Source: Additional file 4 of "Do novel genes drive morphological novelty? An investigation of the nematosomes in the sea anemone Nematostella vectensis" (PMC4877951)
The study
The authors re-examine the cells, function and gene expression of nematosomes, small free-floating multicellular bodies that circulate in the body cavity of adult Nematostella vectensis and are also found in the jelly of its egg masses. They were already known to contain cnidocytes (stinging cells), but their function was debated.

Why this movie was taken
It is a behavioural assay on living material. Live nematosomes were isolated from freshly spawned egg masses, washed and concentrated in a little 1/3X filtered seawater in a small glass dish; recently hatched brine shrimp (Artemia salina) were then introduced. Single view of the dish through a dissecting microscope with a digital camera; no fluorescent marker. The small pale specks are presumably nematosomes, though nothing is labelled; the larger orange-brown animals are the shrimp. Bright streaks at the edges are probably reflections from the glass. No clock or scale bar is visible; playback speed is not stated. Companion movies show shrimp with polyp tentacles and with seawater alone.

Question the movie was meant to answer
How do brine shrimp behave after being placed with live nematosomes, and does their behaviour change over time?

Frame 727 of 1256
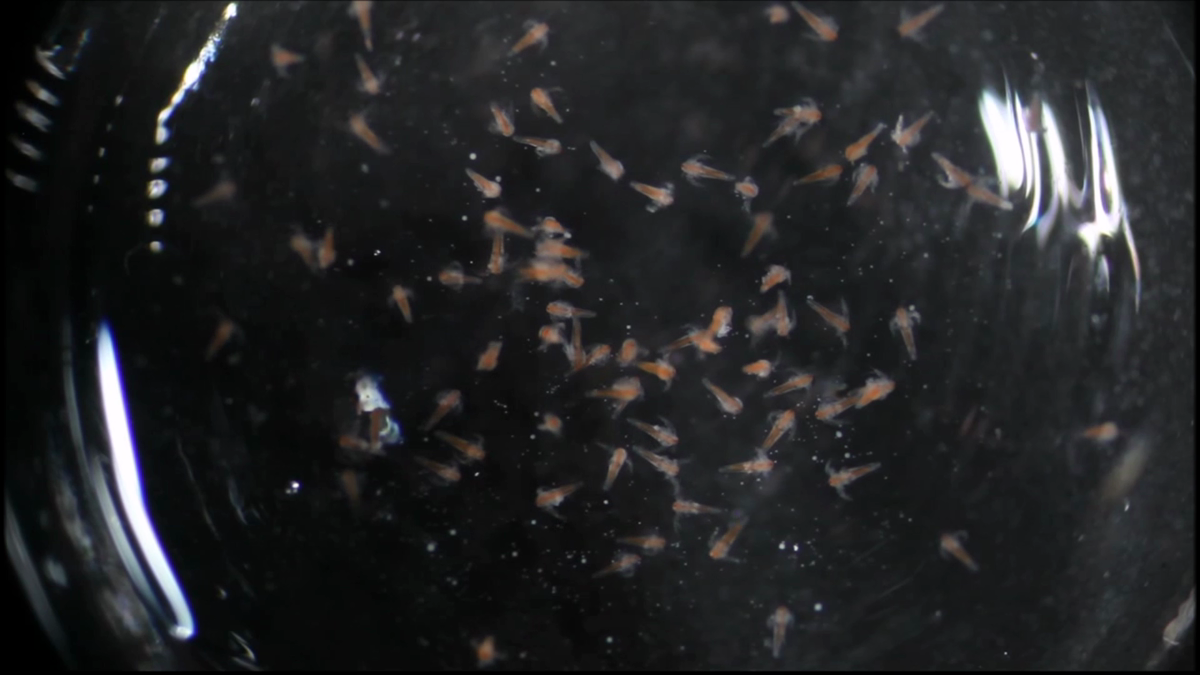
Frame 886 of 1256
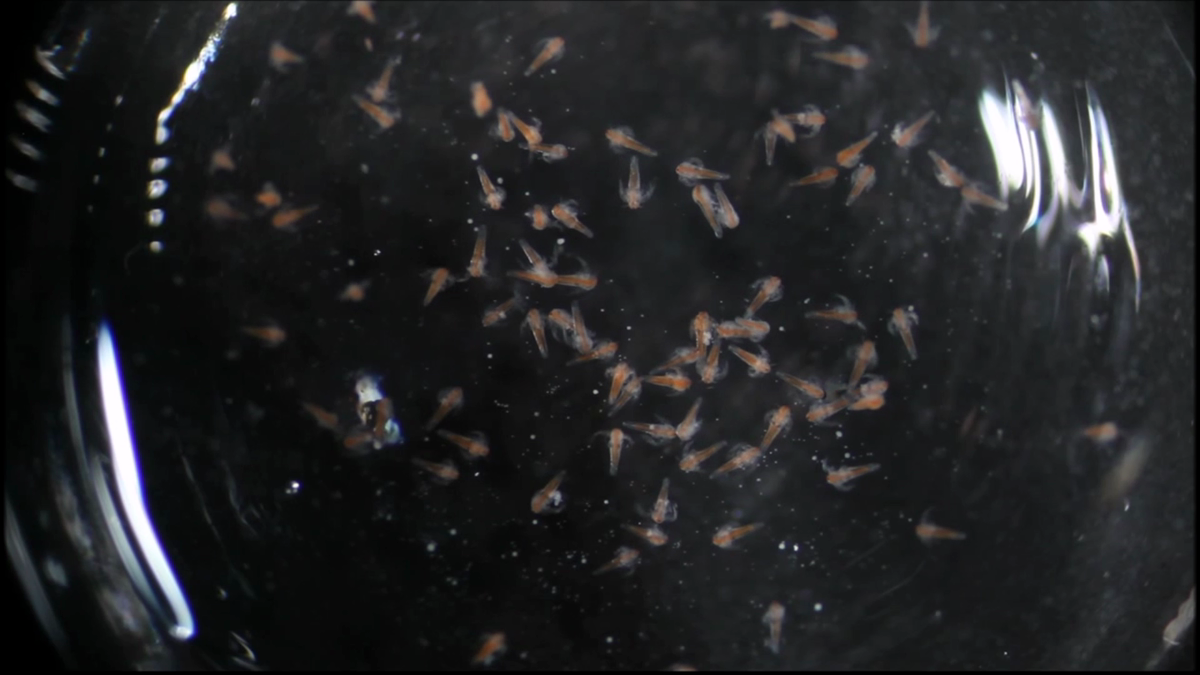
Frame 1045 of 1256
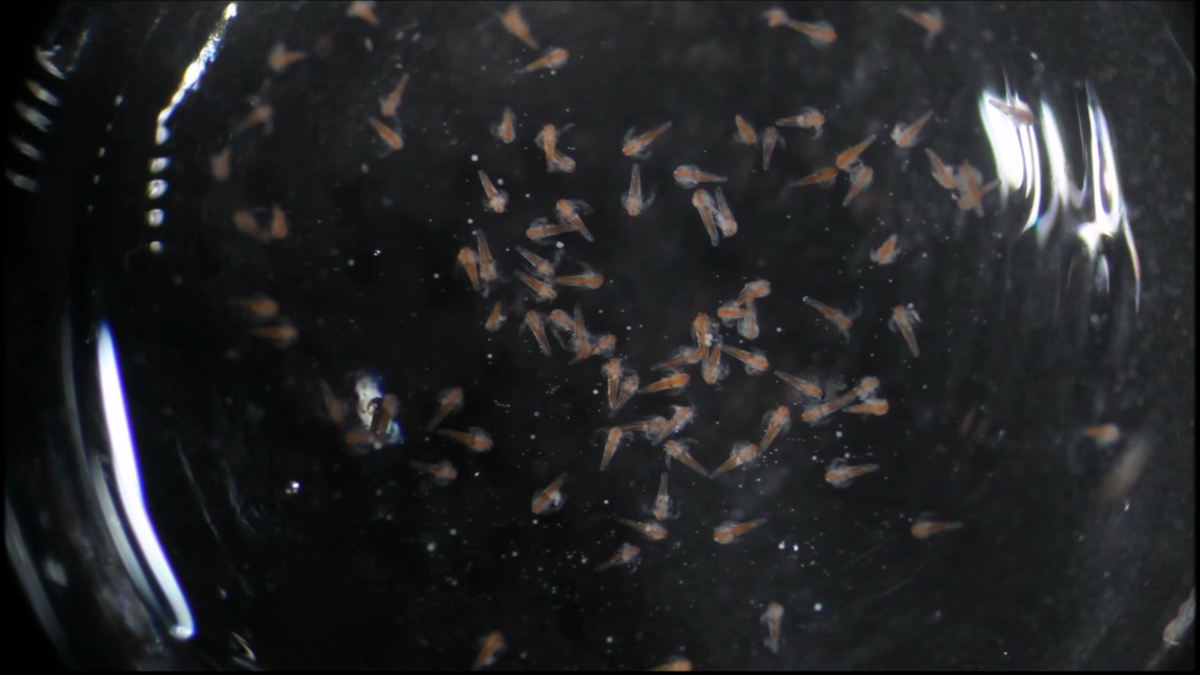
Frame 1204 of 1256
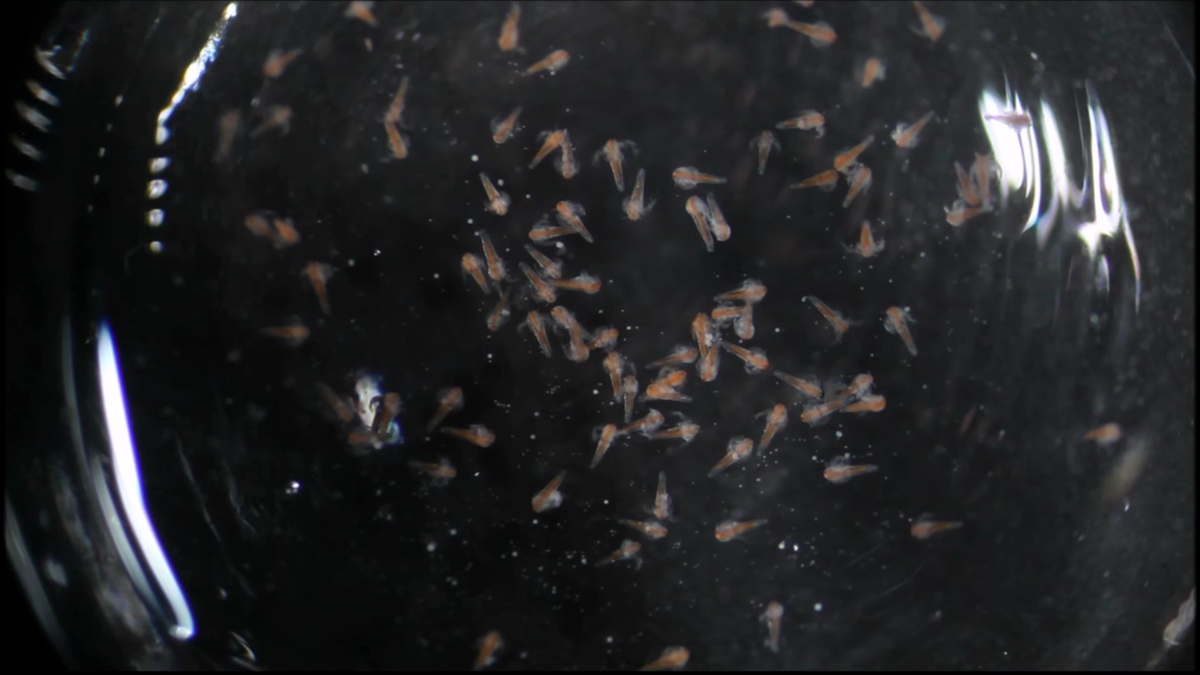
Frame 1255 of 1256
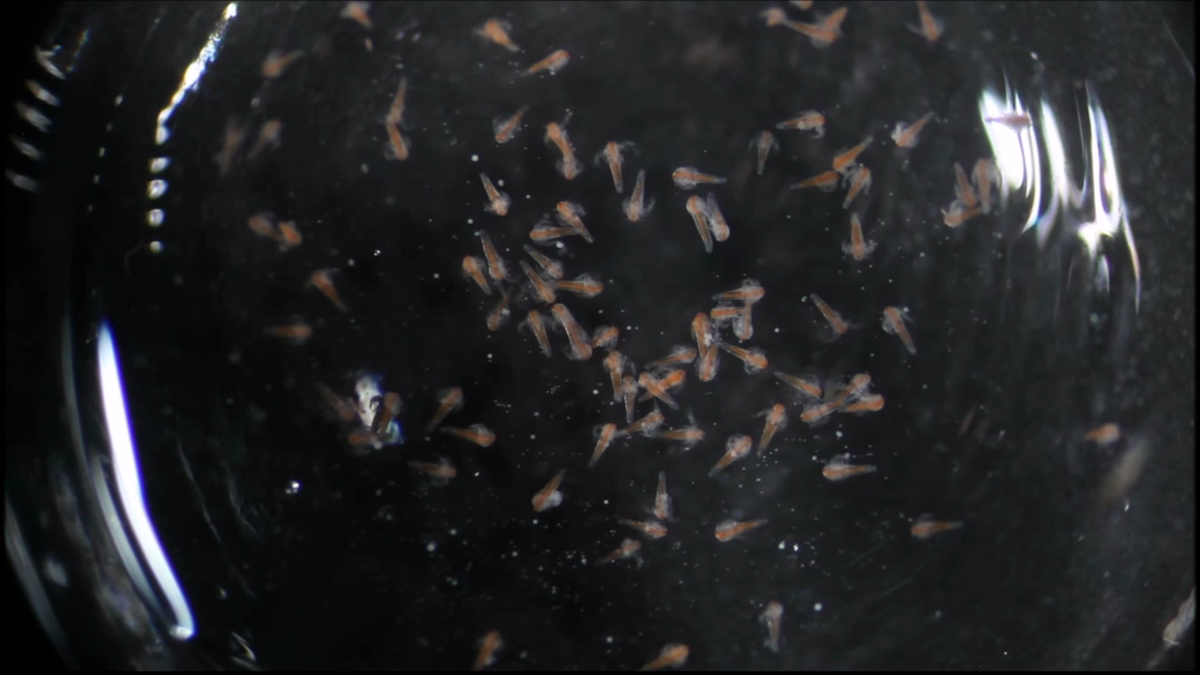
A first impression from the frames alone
A granular clump on one shrimp becomes the centre of a lasting cluster of stalled shrimp. Seen: the clump is on one animal by about 717, stays with it to the end, and neighbouring shrimp become stationary against it. The notes place its appearance near 680, its movement with the host, and the stalling of a third shrimp on it by about 850. Earlier crossing groups came apart. Established: nematosomes carry cnidocytes, whose threads can hold prey. Inference: a cluster of nematosomes may bridge several prey, so catching one animal creates a larger sticky target. Jelly debris with adhesive properties would look similar.

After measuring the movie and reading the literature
Sticky-looking clump on one stalled brine shrimp
A pale clump, very probably anemone stinging bodies, rides on one already stalled brine shrimp, and only one of three shrimp seen touching it stays there, so the idea that it is a growing sticky trap is not shown.

Nematosomes are free bodies packed with stinging cells, and this dish tests whether they stop brine shrimp. The first reader saw a pale clump on one shrimp become the centre of a lasting cluster and proposed that it bridges prey into a growing sticky target.

The evidence for that growth is thin. Three moving shrimp clearly touched the clump at 676-802. One stayed and two left. Two other shrimp carry obvious pale clumps at the end, and neither has a companion touching it. Two tests the claim needs are impossible here: a jelly-only dish and a view of threads inside this clump. A third, the staying rate of contacts without a clump, was not measured.

What is seen is real. The clump tracks with its host from 676 and is still to within a pixel after 895. A white patch was already on that animal at 508-559 and is seen again, larger, when another shrimp collides with it at 676. The host was nearly stationary from about 571. The left neighbour had stalled before the clump was exposed, and the right one carried its own grains. Only one swimmer, arriving at 772-793, came in and remained. It shifted in place until about 916, which fits tethering but also fits the gradual stalling seen everywhere.

That stalling is dish-wide: persistent orange area rose from 578 to 9024 px, while seawater stayed at 235-302. Among 60 hand-marked shrimp the host had 1, 3 or 4 neighbours at 10, 15 or 20 px, not significantly more than after random jitter (P 0.76, 0.25, 0.17). In the claim's favour, the largest linked group exceeds that null at 15 and 20 px and includes the host, though the null also disperses the crowd.

The paper already shows the core. Nematosome clusters adhere to subdued shrimp, spent capsules pierce the cuticle, and Fig. 3a shows shrimp grouped around aggregates. Jelly was dissolved, filtered and washed away, making it the weaker rival. In Cassiopea, free stinging bodies likewise stick to nauplii, and brief contacts escape.

My reading: a nematosome aggregate on subdued prey, very probably, as the authors show. That identity is inferred, and physical holding is untested. The extra claim rests on one shrimp out of three contacts. A decisive test would film swimmers meeting shrimp with and without aggregates at resolving magnification, beside a jelly-only dish.

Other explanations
1. Adhesive hub that enlarges the target (about 15% for this group). Against: 2 of 3 contacts left; 2 of 3 clump-bearers have no companion; neighbour excess not significant. For: the joiner kept shifting for about 100 frames without leaving, host and joiner both lie 5-6 px from the clump, linked groups exceed the null at 15-20 px, and Fig. 3a shows shrimp around aggregates. Shrimp across the dish also slow in place, so staying put does not prove tethering.
2. Egg-jelly debris or mucus (about 10%). Against: jelly was dissolved in 4% cysteine, filtered and washed 3-5 times. For: it would look the same at this magnification. The needed jelly-only dish does not exist.
3. Crowding alone as the cause of stalling (under 5%): seawater dish shows no sustained stalling. Crowding is, however, enough to explain contact at 10 px.
4. Clump or part of it transferred by the collider at 676 (about 25%, compatible with the best explanation). For: visible area jumps from 0 to 45-113 px. Against: a white patch was already on the host at 508-559.
5. Glint or compression artefact (under 3%): it follows the animal through rotation and over 500 frames.

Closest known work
PMC4877951 (source, passages opened): same assay and movie; clusters attached to subdued shrimp, grouped shrimp in Fig. 3a. Differs: no time course and no hub claim in what I read.
PMC7018847 (cassiosomes of Cassiopea, passages opened), nearest independent paper: free stinging bodies stick to and kill Artemia nauplii; its Fig. 3b legend has cassiosomes lodged in two different nauplii; brief contacts escape; mucus without cassiosomes and seawater do nothing. Differs: another animal and nematocyst type; no growing cluster in the passages read.
PMC13354778 (passages opened): repeats that nematosomes immobilize prey; nothing on clusters in the passages read.
PMC10826341: search result only, not opened.
Left as new: only the timing of one group, 1 of 3 contacts staying, which is too little for a claim.

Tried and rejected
Tests the claim needs: (a) do contacts with a clump stay more often than contacts without one? Only the clump side was counted, 1 of 3 staying; the matched rate for clump-free contacts was not measured and 3 events could not decide it. (b) Does jelly alone hold shrimp? Cannot be run, no such movie. (c) Are there nematosomes or threads in this clump? Cannot be run at this magnification. (d) More companions on clump-bearers? Came out against: 1 of 3, and host P 0.17-0.76.
Also tried: backward tracking, lost at 577-673; joint drift as a test of bonding, uninformative because isolated shrimp are equally still after 895; whiteness against contacts, confounded by glints; group-size excess at 15-20 px, real in the numbers but the null disperses the crowd and is sensitive to distance; polyp movie not used as a cluster test because tentacle tissue counts as stalled.

